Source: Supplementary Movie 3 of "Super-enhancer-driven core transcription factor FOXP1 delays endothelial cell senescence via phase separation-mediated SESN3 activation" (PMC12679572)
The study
The authors study ageing of cultured human endothelial cells (HUVECs) and the transcription factor FOXP1, much of which is predicted to be intrinsically disordered. They test how FOXP1 behaves physically, both in cells and as a purified protein.

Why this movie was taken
It is part of the test-tube work; no cells are present. Full-length human FOXP1 fused to EGFP was made in E. coli, purified by its His tag and filmed in solution. The round bodies are what the paper calls droplets. Left panel: transmitted light (the paper says DIC). Right panel: green fluorescence, taken to be EGFP, so green shows where the fusion protein is. The two panels appear to show the same field; the lower half of the frame is empty black. Scale bar 75 µm. No clock is printed, and the frame interval, protein concentration and buffer for this movie are not stated.

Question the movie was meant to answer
How does purified EGFP-FOXP1 behave in solution over time, with no cells present?

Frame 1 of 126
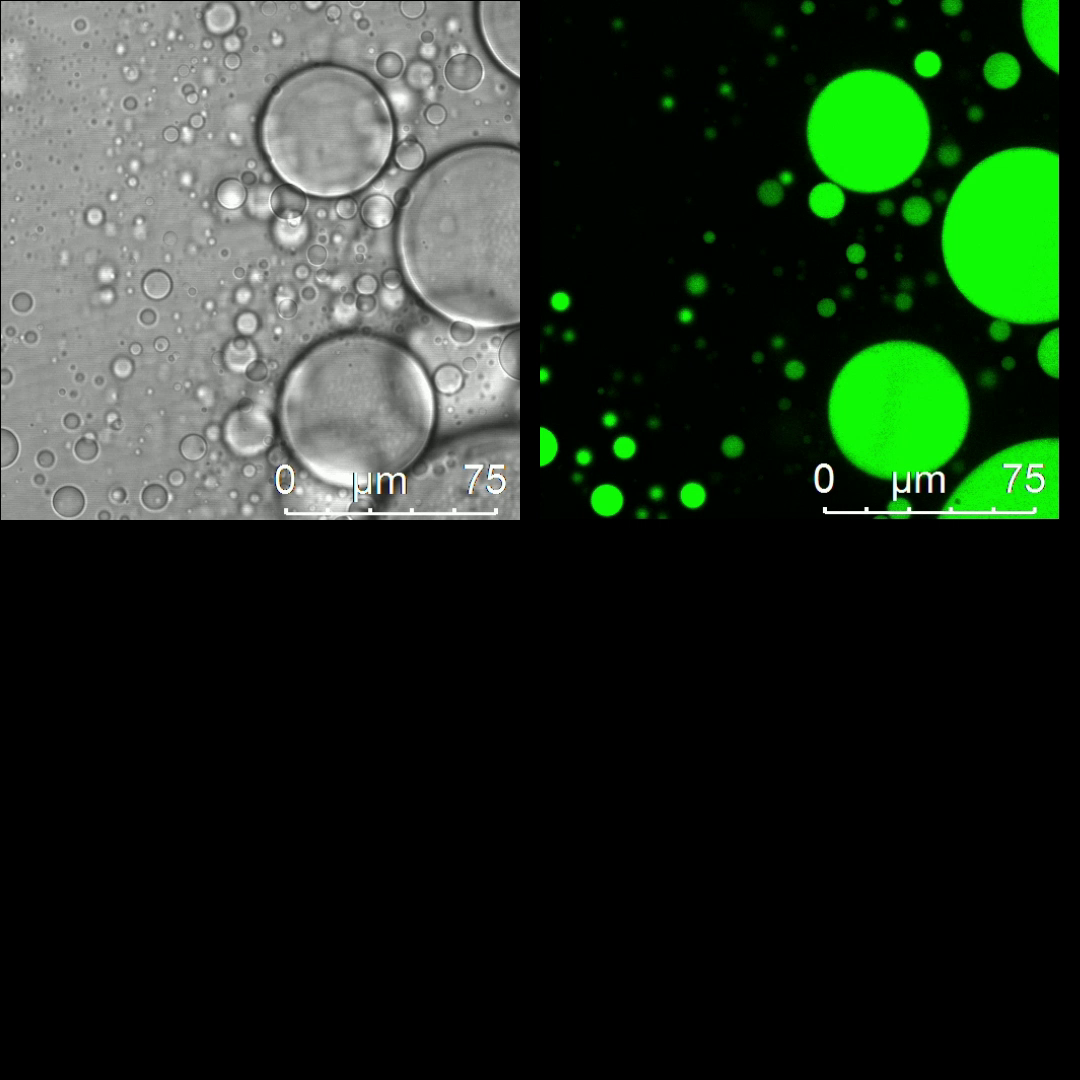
The system is a single purified protein, human FOXP1 fused to EGFP, sorting itself between a protein-rich phase and the surrounding buffer. In cells, FOXP1 is a transcription factor that binds DNA through its forkhead domain. Long disordered regions like those predicted in FOXP1 can, in other proteins, make many weak, short-lived contacts that hold molecules together as a dense liquid. With no cells present, the movie asks whether the fusion protein can do this alone, and whether its droplets flow, fuse or stay fixed.

The protein has already demixed: EGFP signal is concentrated in round bodies, while the buffer between them looks dark, although a dilute pool could lie below the display range. Their near-circular outlines suggest that surface tension shapes them, as in a liquid, but one frame cannot prove fluidity. Sizes run from a few micrometres to over 60 µm, far larger than a nucleus, so the biggest probably grew by earlier fusion or by taking up protein. A small droplet sits against a large one, still with its own boundary, making it a candidate for fusion. Small droplets look dimmer, some probably because they lie out of focus; the large ones are saturated, so brightness cannot rank their protein concentration.

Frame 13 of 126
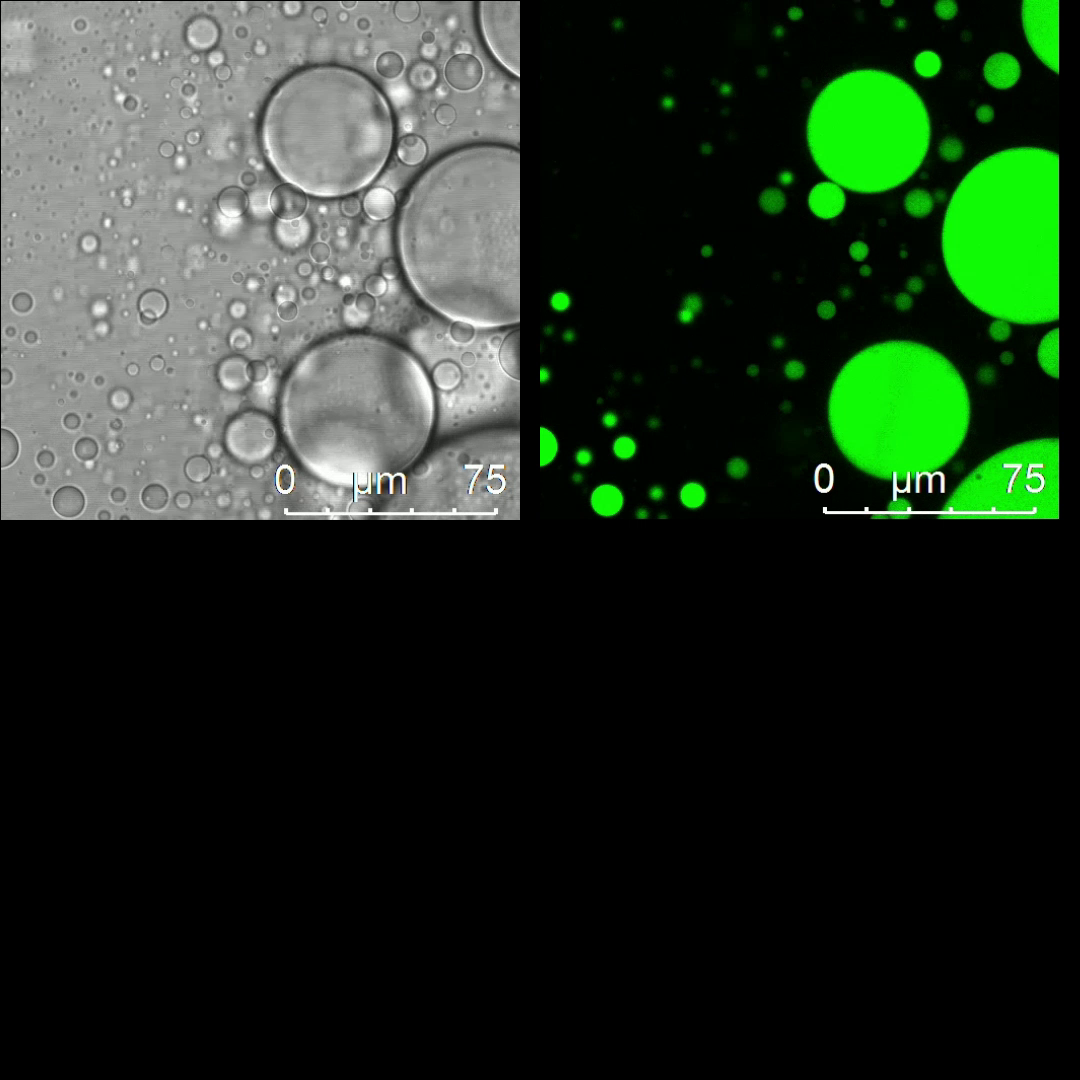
The protein has stayed demixed, and its droplets now fall into two groups: those that hold position and those carried through the buffer. The large droplets keep their place, size and round outline, as do several bright small ones, probably because they have settled on the glass. Many dimmer small droplets shift by a few micrometres after a still start. Those near the EGFP focal plane move up to about 8 µm, while an out-of-focus pair seen in transmitted light moves about 12 µm, as expected if flow is faster away from the glass. Neighbours move together locally but in different directions across the field, which suggests slow buffer flow around the large bodies more than independent Brownian motion.

The fusion candidate has not fused: the small droplet, about 13 µm across, still meets the large one with its boundary intact, their edges touching within the EGFP plane itself. Contact alone is therefore not enough over this interval. A trapped buffer film, surface charge or a stiffened interface could delay merging. Elsewhere, one drifting droplet has come up against a brighter, stationary one, but they remain distinguishable.

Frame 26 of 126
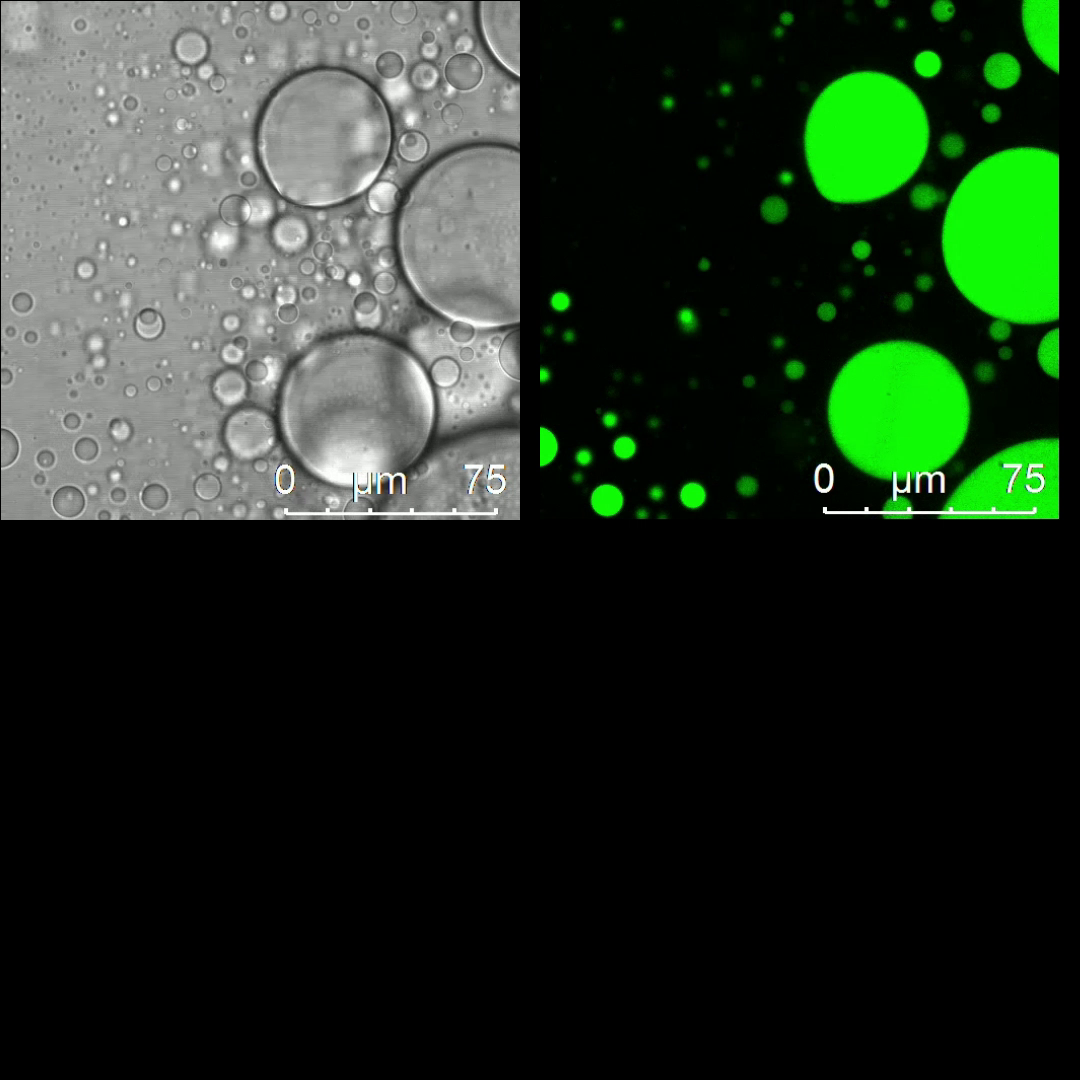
The protein-rich phase behaves as a liquid here: the small droplet has fused with the large one it was touching. Their separate boundary is gone in both EGFP and transmitted light, leaving one teardrop-shaped body about 48 by 43 µm with a blunt bulge where the partner sat. The join has already widened beyond a narrow neck, and the far pole of the small droplet has retracted by roughly 7 µm. Surface tension is probably pulling protein into the larger body against its viscosity, which would explain the smooth, still incompletely rounded outline.

The boundary seen earlier was therefore a temporary barrier, favouring a buffer film that finally ruptured over a rigid shell. Because the suspended droplets also stood still and then shifted along with the fusion, playback may hold images, so neither the delay nor the merging speed can be read reliably. Elsewhere, a dim droplet has slid past the bright stationary one without fusing, probably at another depth.

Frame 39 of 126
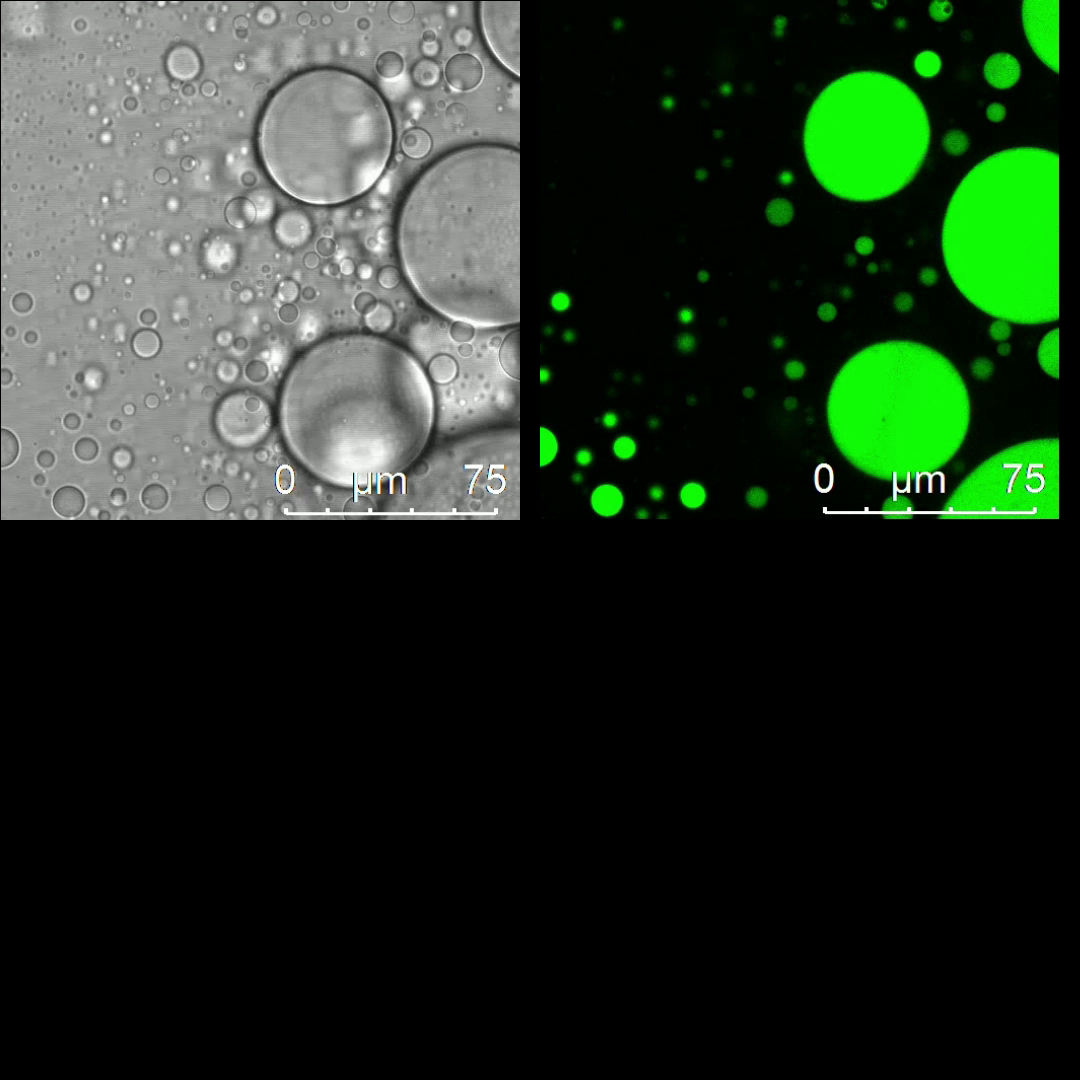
The fused EGFP-FOXP1 droplet has relaxed to a nearly round shape about 45 µm across: its corner is gone, with protein redistributed through the whole body. Flow driven by surface tension explains this, whereas a solid-like gel would be more likely to keep the teardrop shape. The suspended droplets again stay still, then jump with the shape change, so held images still prevent a relaxation time from being read.

Coarsening is probably continuing elsewhere. The droplet in the gap between two large bodies has vanished in both channels, and the relaxed droplet's facing edge is slightly blurred, so it was probably absorbed there, though drift is possible. In transmitted light, two neighbours beside the lower large droplet give way to one of roughly their combined volume, probably by fusion outside the EGFP focal plane.

By contrast, the dim droplet has now separated from the bright stationary one, supporting passage at another depth. One small droplet's dark pocket has enlarged, perhaps trapped buffer.

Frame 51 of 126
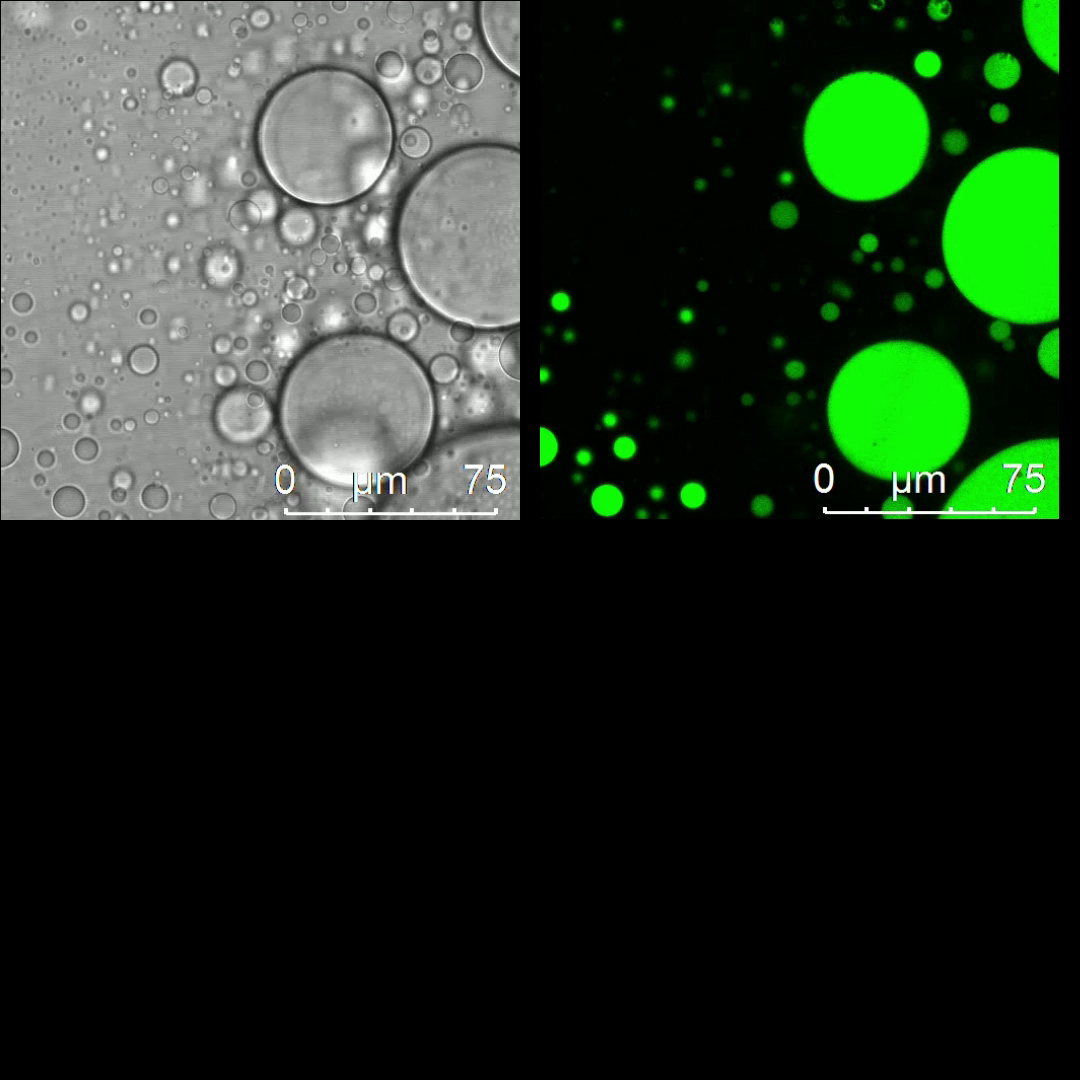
The protein-rich phase is now mostly at rest, with surface tension having finished its work on the fused EGFP-FOXP1 droplet: its facing edge has sharpened and it keeps a round outline at the same size. The other large droplets hold shape too, so no further growth of these bodies is visible.

Buffer flow still rearranges the suspended droplets after a held stretch. Beside the lower large droplet, two overlapping droplets have come apart, one moving about 9 µm while the other stayed, so they were probably at different depths. Nearby, a moving droplet now overlaps a smaller one, and EGFP shows a faint elongated patch there. This could be contact or early fusion, but overlap in depth would look similar.

Near the top of the field, several small droplets now show dark EGFP pockets or pitted edges, extending the change seen earlier in one. Protein-poor buffer may be collecting inside them, as in vacuolated condensates elsewhere, although a shift in focal plane could also expose such pockets.

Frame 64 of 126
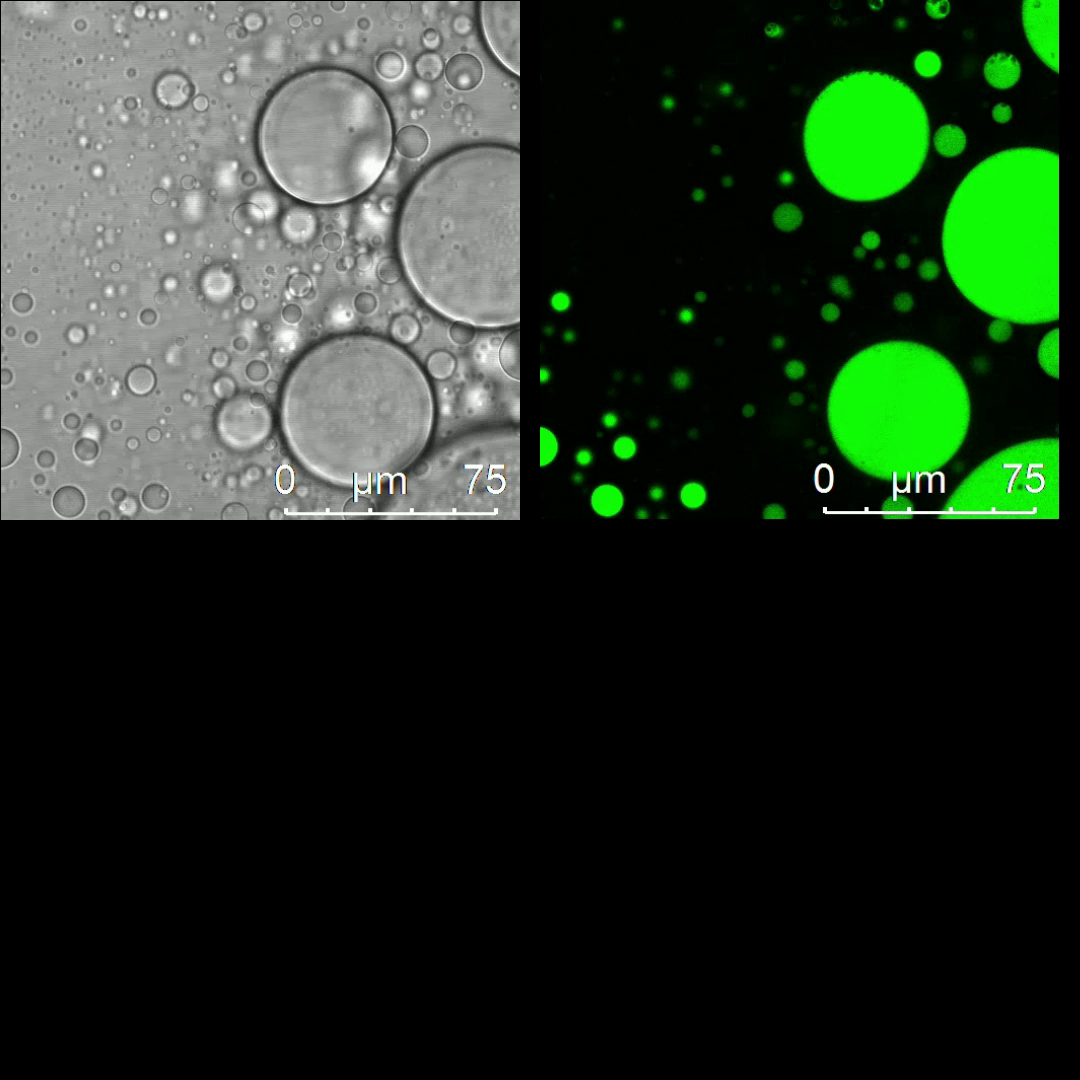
The largest EGFP-FOXP1 droplets have settled into stable shapes, while protein-poor pockets have appeared in two of them. The recently fused droplet keeps its round outline and size, but EGFP now shows a row of small dark notches along the edge facing the top of the field, where smaller droplets already had pits. The large droplet cut off by the upper corner instead shows small dark patches inside its body. Two small droplets nearby also show clearer dark cores. Because the affected droplets cluster toward the top, a local change in buffer, such as evaporation or mixing, may be drawing buffer into the dense phase. The interior patches show that this is more than a tilted focal plane cutting one edge, though particles lying against the droplets could look similar.

Suspended droplets again move, by up to 7 to 8 µm, after a held stretch. One between two large droplets now gives a wider, brighter EGFP disc, growing from about 9 to 12 µm across while its transmitted-light outline does not widen, so it has more likely moved into focus than grown. A broad shadow within the lower large droplet has gone in transmitted light; an overlying droplet may have drifted off or fused, but no enlargement is measurable. The elongated patch remains irregular, so completed fusion is not supported.

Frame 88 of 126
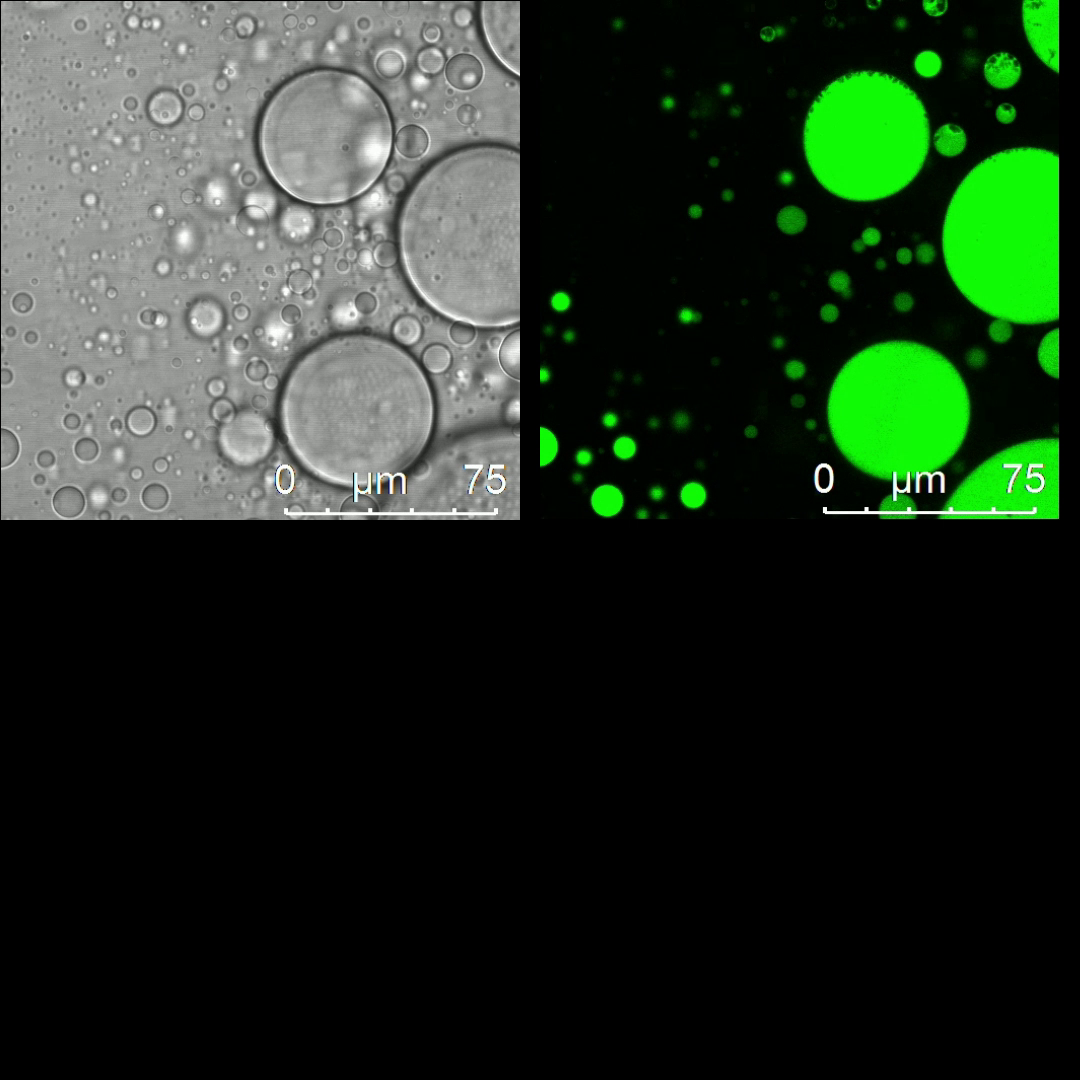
The protein-poor pockets are spreading through the EGFP-FOXP1 droplets from the top of the field. The notches along the recently fused droplet have deepened and reach farther down its sides. New pits line the upper edge of the large droplet next to it, and the small droplet between them, smooth before, now has dark pockets. In the large droplet at the upper corner the dark patches lie well inside the body and have become more conspicuous, so pockets do not have to start at an edge. The pitting grew over two successive image updates while droplet sizes held, which argues against focal tilt. A bright small droplet near the top stays unpitted, as do the lower droplets, so a gradient alone does not explain it.

Transmitted-light outlines remain smooth and round, so the droplets are not dissolving as a whole. Buffer is probably separating inside the dense phase, or creeping beneath droplets where they wet the glass; the EGFP discs are slightly narrower than the transmitted outlines, consistent with a section near the glass.

The elongated patch now looks rounder in EGFP, but two overlapping outlines persist in transmitted light, so fusion remains unsupported.

